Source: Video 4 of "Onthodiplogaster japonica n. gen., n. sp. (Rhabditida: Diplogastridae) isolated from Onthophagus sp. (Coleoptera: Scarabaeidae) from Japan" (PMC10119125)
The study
The authors describe a nematode isolated from a dung beetle collected on a rotten mushroom in Kyoto, covering its morphology, mouth (stoma) structure and molecular phylogeny. They also offer it different potential foods in culture (a prey nematode and two fungi) and observe its behaviour under the microscope.

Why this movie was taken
It belongs to the food tests. A juvenile of the new species (strain NKZ390, reared on E. coli OP50) is filmed among the mycelia of an unidentified Mucorales fungus that had been isolated from a carrier beetle. Fungal cultures were grown on 2.0% malt extract agar; the nematodes were rinsed in deionised water before transfer, but some E. coli was retained in the culture. Single-panel light microscopy in natural colour, with no fluorescent marker or label; the thread-like structures are fungal hyphae. Frame interval, playback speed and scale are not stated, and there is no printed clock or scale bar.

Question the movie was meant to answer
How does the nematode behave, with its body and its mouth region, when placed among the hyphae of this fungus?

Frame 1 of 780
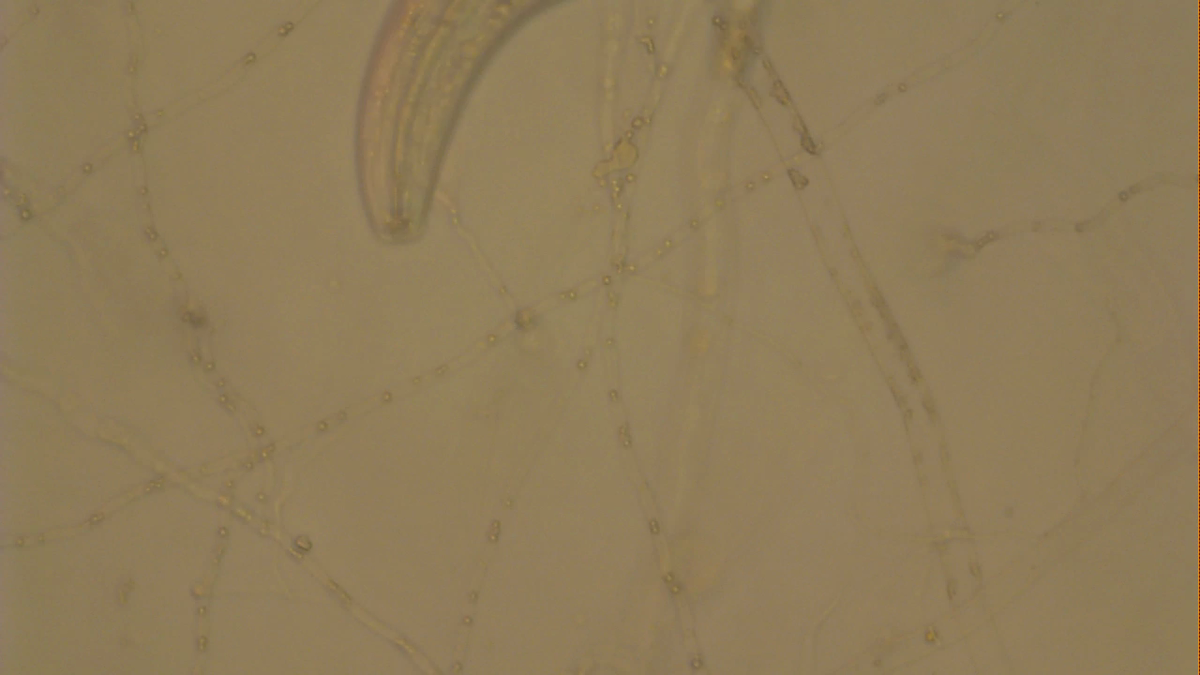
A juvenile of *Onthodiplogaster japonica* has its front end among the hyphae of a Mucorales fungus, and the test is whether it treats them as food or as obstacles. The worm moves by contracting longitudinal muscles against a pressurised body cavity and flexible cuticle, which produces dorsoventral bends. In diplogastrids generally, the mouth opens into a stoma with teeth that can be moved by muscle, and a muscular pharynx sucks in food; the rear pharyngeal bulb is glandular and lacks a grinder. Feeding on hyphae would probably require piercing or tearing the wall and then sucking out cytoplasm. Pumping alone would not prove this, since leftover E. coli could also be swallowed.

Here the anterior body is curved, with its blunt tip directed into an open gap in the mycelium. A small refractile structure at the tip is probably the stoma, and lengthwise lines behind it probably outline the pharynx. A thin hypha lies beside the head, but no bite is evident. The hyphae range from thin threads to broad tubes, as expected of Mucorales, whose hyphae are largely without cross-walls. Many carry refractile bodies, perhaps lipid droplets or cytoplasmic remnants, so some may already be aged or partly empty. A single frame cannot show movement or pumping.

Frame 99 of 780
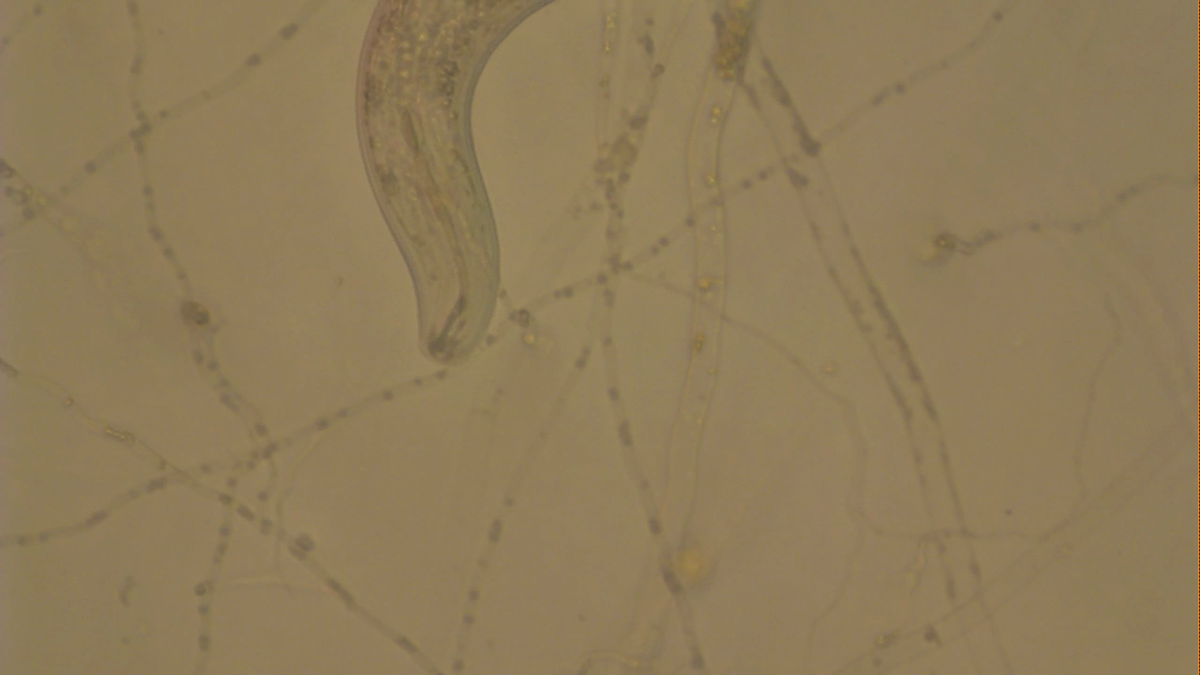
The juvenile is probing the mycelium while creeping forward. It swings its head toward the junction of a thin hypha with a longer, droplet-filled one, partly straightens as it advances, swings strongly to the junction, then bends back so that its lips lie at or very near the longer hypha on the other side. The head gains roughly one body width overall. Alternating contraction of opposing muscle bands probably drives these bends, and the S-curve now in the neck suggests a new bend forming at the head while the older one persists behind.

In other nematodes, lip sensilla and amphids sample touch and chemicals this way, so this may be a search for food, though it could be ordinary crawling. The junction stays in place and neither hypha visibly breaks or collapses, so there is no sign of biting. A focus shift sharpens the stoma walls and darkens the hyphal droplets, so neither change shows mouth opening or fungal damage. Pumping cannot be judged.

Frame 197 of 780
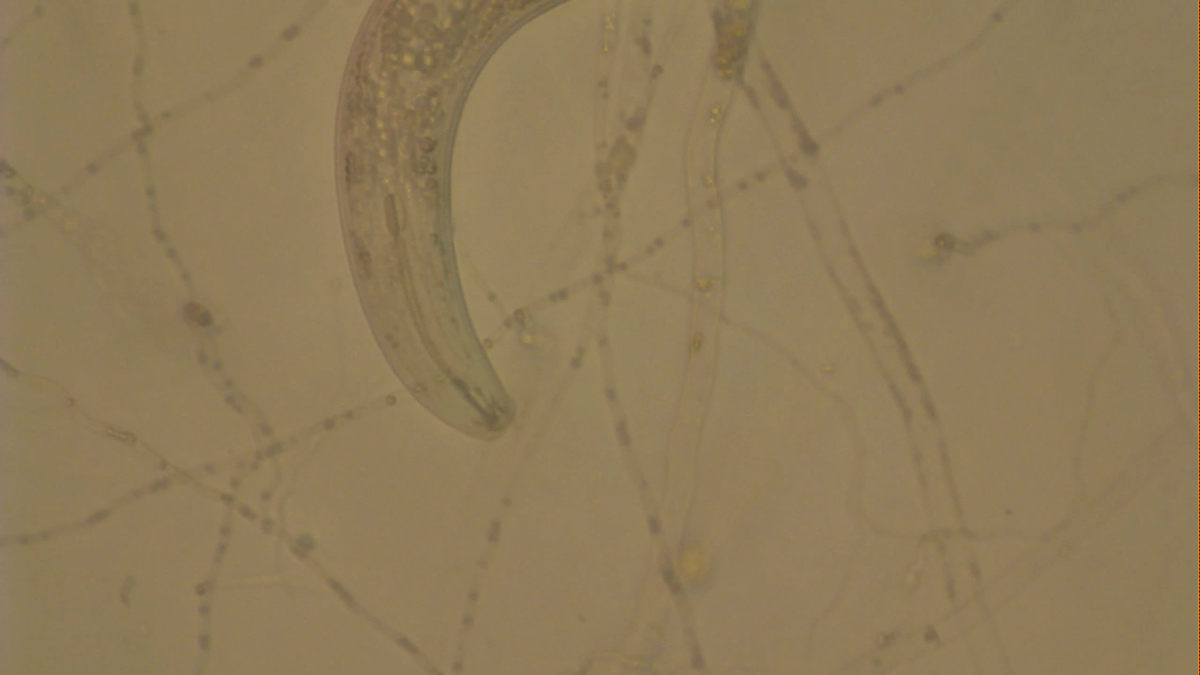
The juvenile returns its lips to the hyphal junction, stays at or very near it from about frame 115 to 148, then swings away and pushes its head past the longer hypha. During the stay its mouth changes: a pale gap opens in front of the dark stoma lining by about frames 119–121 and closes again by about 135, while nearby hyphal droplets hold the same focus. One opening of the stoma, or a slight roll of the head, would explain this. In another diplogastrid, a feeding stroke pushes the stoma and dorsal tooth outward while the front pharynx opens, and strokes are less active on hyphae than on prey (PMC4873264). This is therefore the best candidate so far for a feeding attempt, although no matching pharyngeal stroke is resolved. The junction and its refractile bodies reappear beside the neck without severing or collapse; small punctures would probably escape notice.

The head then bends to the opposite side and back, while the pharynx moves forward by about two-thirds of a body width. The rod-like segment behind the straight lumen is probably the thickened cuticular lining of the median bulb. It looks wider late in the stay, but focus shifts then too, so pumping is not demonstrated.

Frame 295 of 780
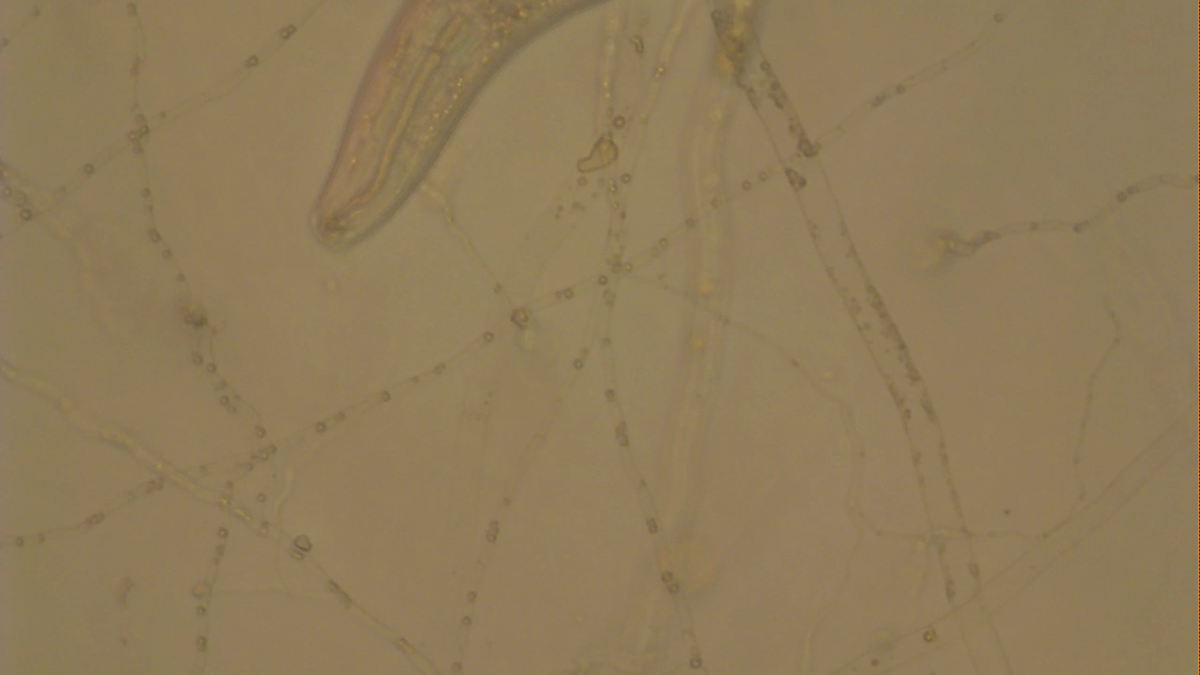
The juvenile switches from exploring to backing out of the mycelium. Its head first swings to one side of the gap and back while the pharynx creeps forward about a third of a body width. From about frame 246 the worm reverses, faster after frame 262, drawing the lips back past the longer hypha by roughly two body widths and then bending away from the junction. The pharynx retreats with the head, so this is whole-body backing rather than contraction of the front end.

In *C. elegans*, reversals use a separate set of command and motor neurons and often precede reorientation; a similar circuit is probable here. The lips appear to lie in an open gap when backing begins, so a spontaneous search reversal, or contact elsewhere on the body, is as plausible as rejection of this hypha.

The uncovered hypha and its junction remain continuous, with droplets along them, strengthening the case against severing or gross emptying. The median-bulb lining looks wider at times, but focus changes too, so pumping remains unproven.

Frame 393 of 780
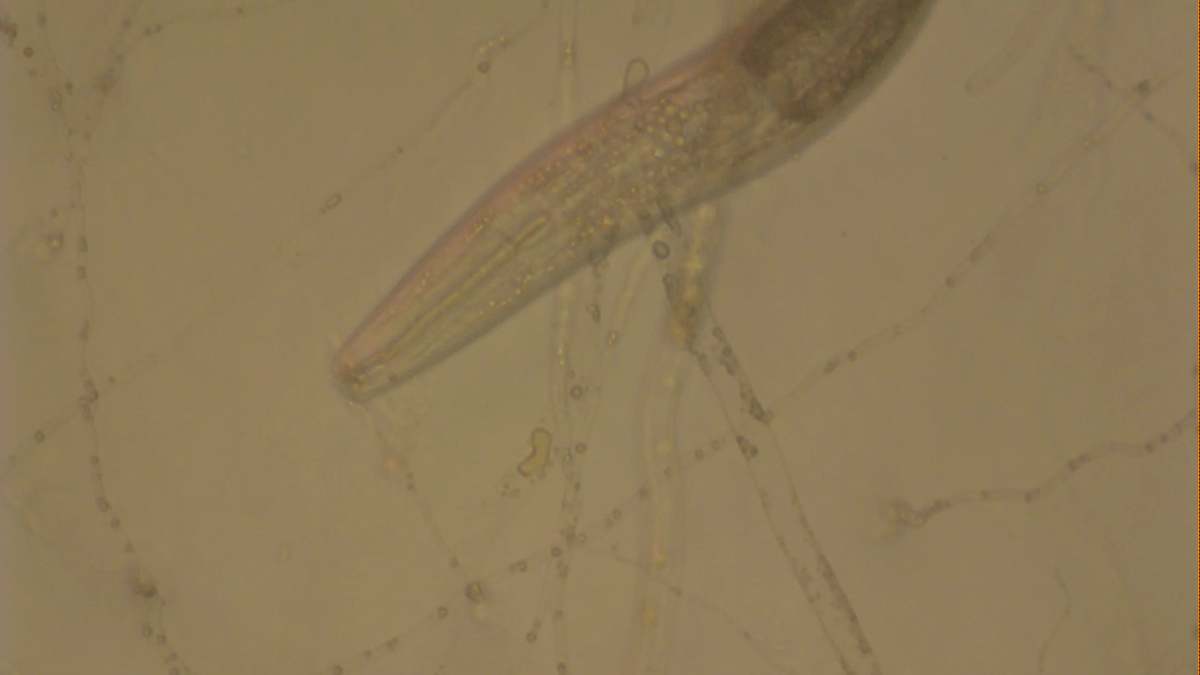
The juvenile interrupts its retreat with wide head sweeps, and this time its lips physically work on something. The neck first hooks sharply to one side (around frame 311), straightens, then swings across. The pharyngeal lumen kinks as it does so and straightens again by about 355, probably because the neck muscles shorten faster than the pharynx can follow. From about frame 337 to 353 the lips press against a refractile body, perhaps a spore or hyphal fragment, that sits against a droplet-filled hypha. The body turns around at the lips and comes away from the hypha; by 357 the head has left and it lies slightly off the hypha, still apparently whole. The lips therefore pushed or gripped it, as a mouth test would, but did not swallow it. Touch-triggered withdrawal or chemical rejection is possible, as is an accidental bump.

The head then sweeps back and straightens toward the thin hypha leading to the earlier junction, which remains continuous. The field was also moved from about frame 369, so most of the apparent last advance is not crawling. The newly exposed dark region behind the pharynx is probably the anterior intestine; its darkness need not mean fungal food, since gut granules or *E. coli* could produce it.

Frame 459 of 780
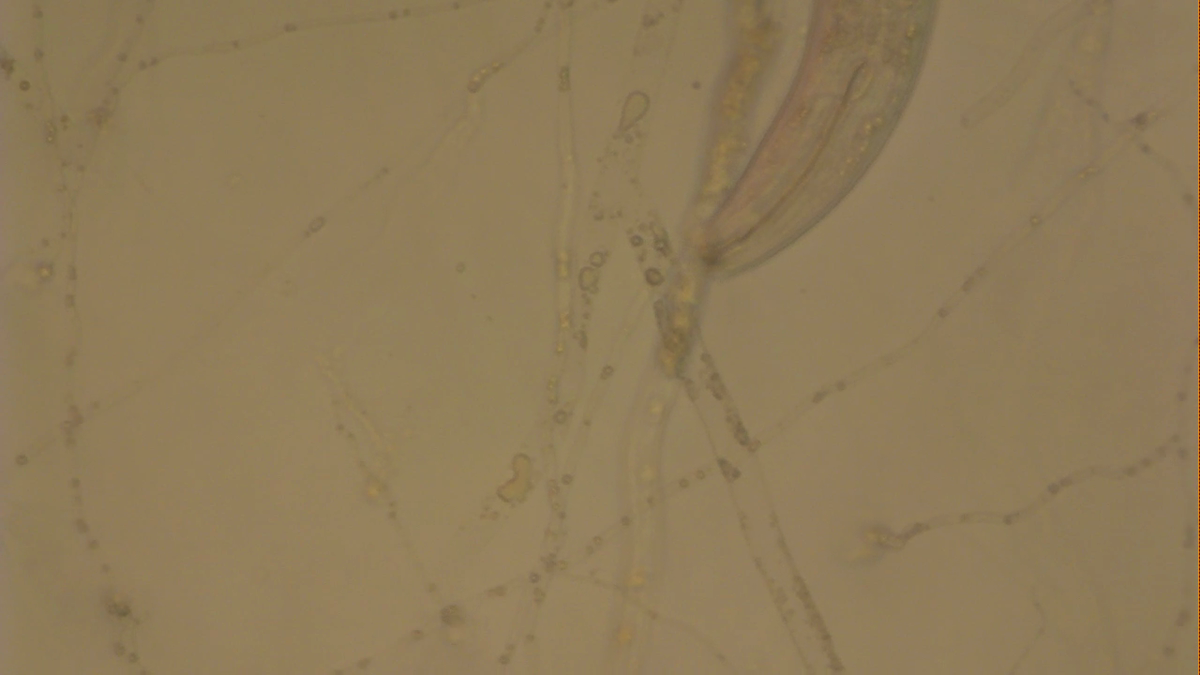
The juvenile resumes backing, now in a long reversal that carries its lips about three body widths out of the gap. The head first hooks sharply to one side (about frame 404), then straightens and curves the opposite way as the worm withdraws. The pharynx and dark anterior intestine retreat with it, so the whole body is reversing, probably driven by bending waves running from tail to head. Most of the withdrawal comes after frame 415, so it follows a head sweep rather than an evident bite, fitting search reorientation as well as rejection.

Around frame 448 the lips pass over a cluster of small refractile bodies, which remain largely in place afterwards. By frame 459 the mouth lies at the edge of a broad, droplet-filled hypha. That hypha is blurred, so it may lie at another depth and contact is uncertain; its uncovered length shows no break or collapse. The pharyngeal lumen now looks darker and continuous, probably because of focus and posture, so this is not evidence of pumping.

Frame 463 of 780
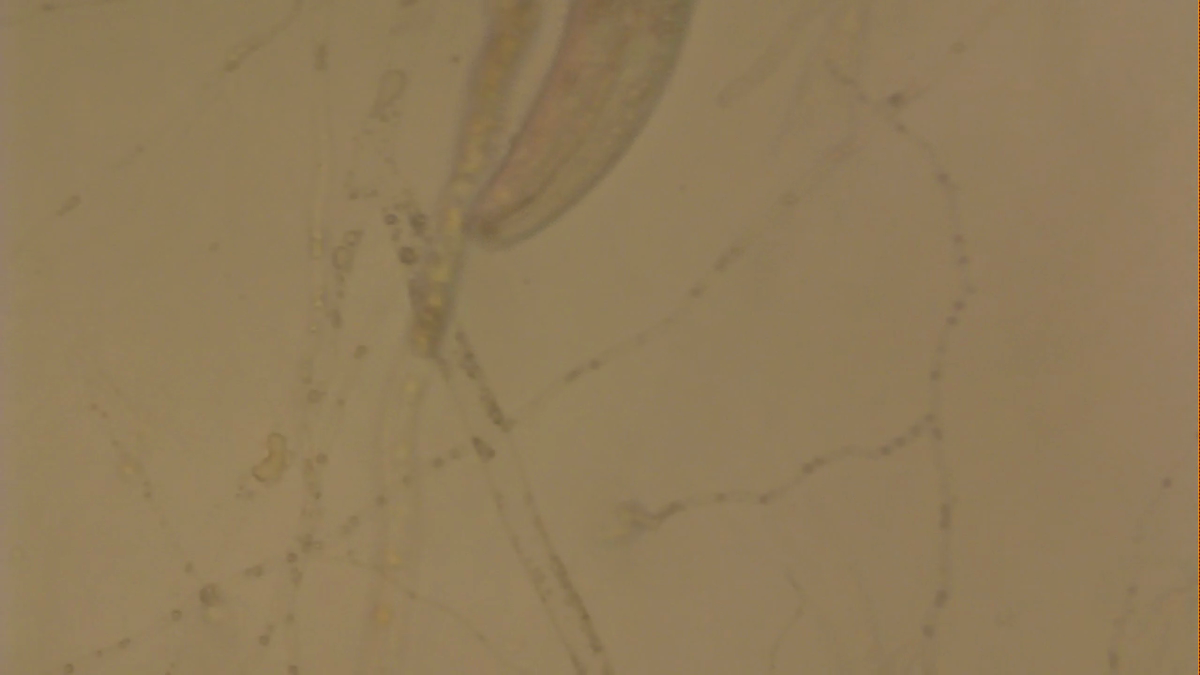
The juvenile has paused, or nearly so, at the end of its long reversal, with its lips beside the broad, droplet-filled hypha. The field itself was moved during these few frames. Measured against the refractile bodies and hyphal crossing near the mouth, the head shifts by only a small fraction of a body width, perhaps slightly away from the hypha, and the curve of the neck is kept. A brief stop would fit the change from backward to forward locomotion, which in *C. elegans* involves switching between command circuits, but four frames cannot show which direction comes next.

The hypha keeps its outline and droplets beside the lips, so this short stay gives no sign of piercing or emptying. Contact remains uncertain because they may lie at different depths. The pharyngeal lumen fades and the lip region looks blunter as focus softens, so neither change indicates pumping or mouth opening.

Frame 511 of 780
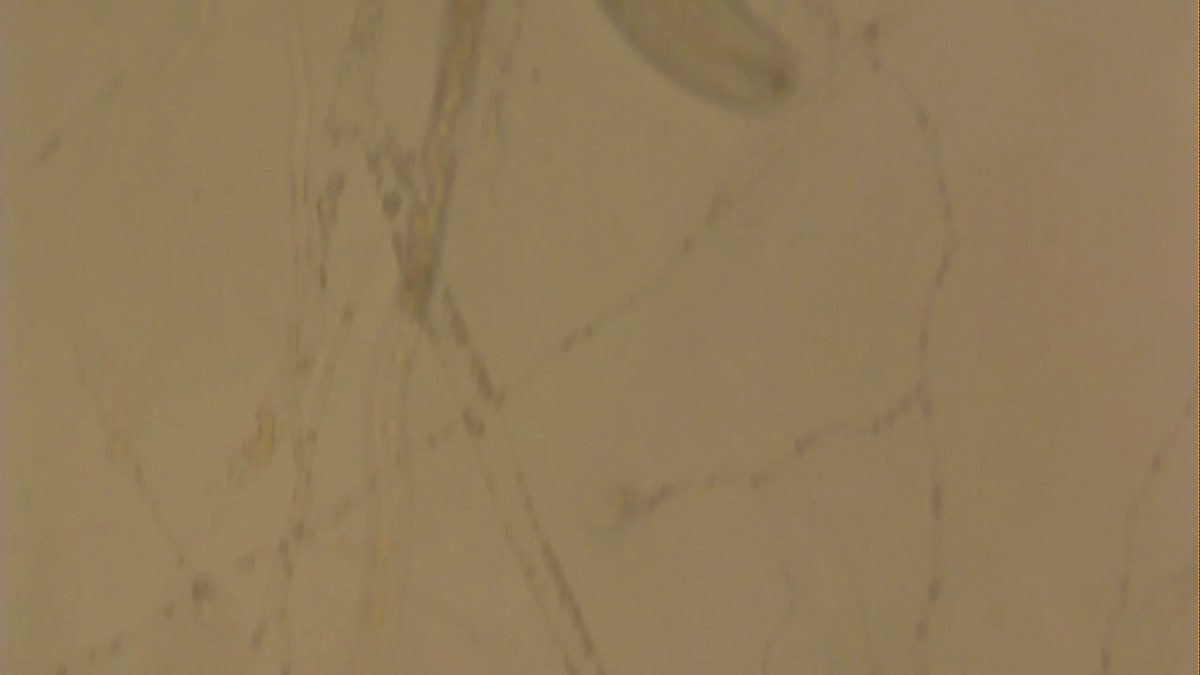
The juvenile ends its pause with a wide reorienting sweep, turning its mouth away from the broad hypha instead of working on it. The lips swing clear by frame 471, and by frame 487 the neck is hooked to the opposite side, carrying the mouth about two and a half body widths toward a thin, beaded hypha. The neck base shifts much less, so this is mainly bending: body-wall muscle on the new inner side probably shortens while the opposite side relaxes. In *C. elegans*, reversals often end in such a turn before forward movement, which would fit a search sequence here.

The uncovered broad hypha is continuous and still full of droplets, so the brief stop caused no visible piercing or emptying. The stoma and pharyngeal lumen sharpen with focus, without a clear pumping cycle. The view was moved and the worm lost around frame 503; by frame 511 the lips are back near the same place relative to the hyphae, with the hook partly relaxed. They lie near the thin hypha, but contact is unproven.

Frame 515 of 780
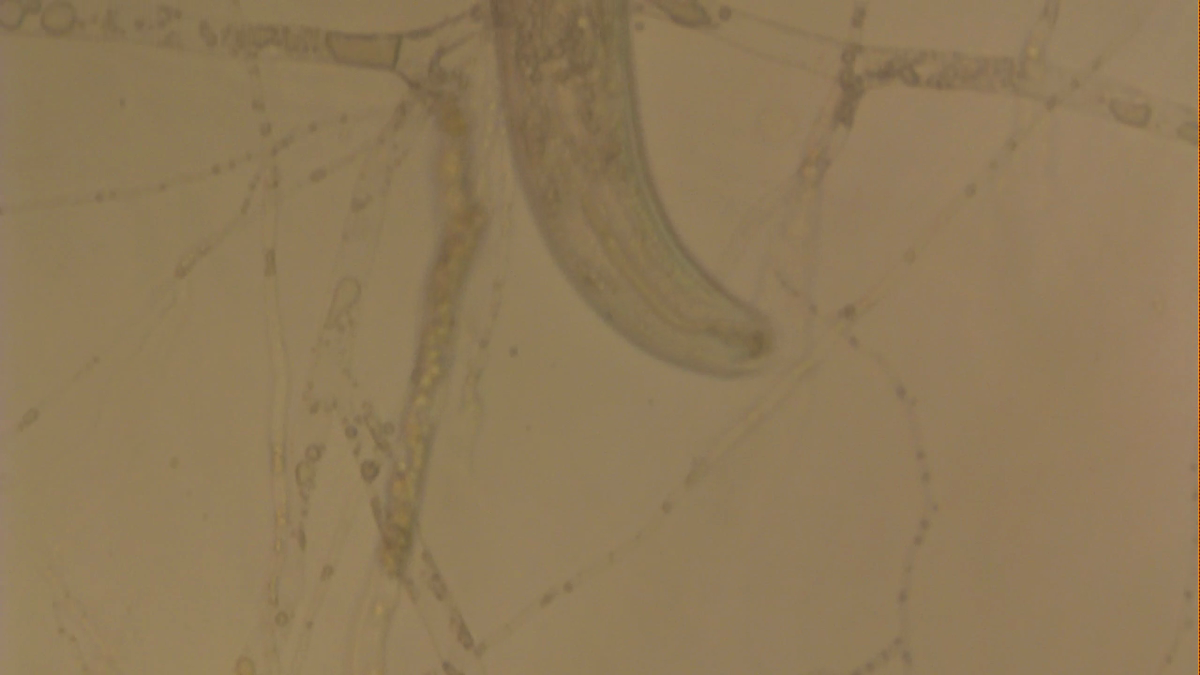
The juvenile is holding its bent posture: over these four frames its lips keep almost exactly the same place relative to nearby hyphal bodies, so the large apparent displacement is the field being moved. Body-wall muscle on the inner side of the bend is probably still contracted. A brief hold after the sweep could precede forward movement or another search bend, but the interval is too short to tell.

Sharper focus shows a gap of about a quarter body width between the lips and the thin, beaded hypha, which argues against biting it; a fainter hypha passes closer, with uncertain contact. The pharyngeal lumen follows the bend smoothly, and its clearer outline is not evidence of pumping. The granular tissue behind it is consistent with anterior intestine.

Beside the worm, a broad hypha shows what is probably a cross-wall. Mucorales can wall off old or injured regions, but the worm is not seen causing this.

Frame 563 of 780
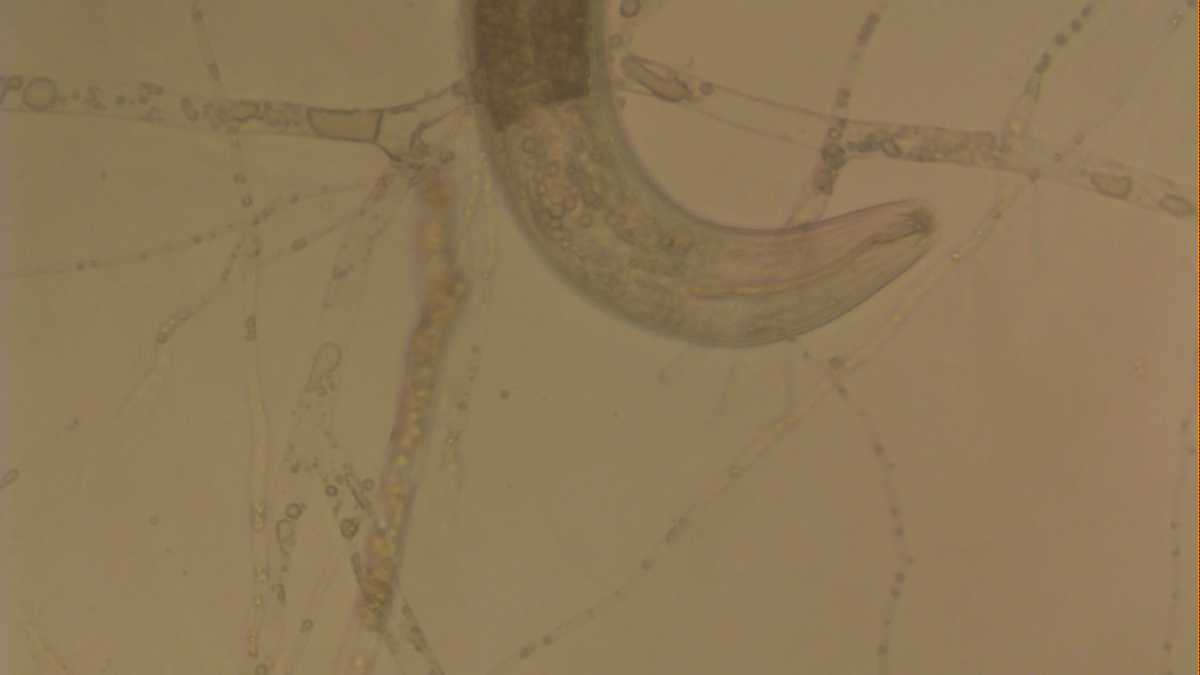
The juvenile has gone from reversal and reorienting sweep to forward crawling on a new heading, so the search sequence suggested earlier is now complete. The neck first hooks tighter, quickly, by frame 531, bringing the lips to a droplet-bearing side branch of the second broad hypha, the one with the probable cross-wall, rather than the hypha it had backed against. The worm then advances with little pause: the lips cross this branch, approach that second broad hypha around frame 547 and swing slightly away as the neck opens. The dark intestine and pharynx advance about half a body width, mostly before frame 547, so bending and crawling both carry the head. Muscle contraction probably passes backward from the neck as the head relaxes.

The side branch was at most briefly touched. The lips now stop short of the next beaded hypha, and no hypha is visibly cut or emptied. The pharyngeal lumen shows no pumping cycle.

The sharp front of the dark tissue is probably the pharynx–intestine boundary, so the paler granular tissue earlier called anterior intestine more likely surrounds the rear pharynx.

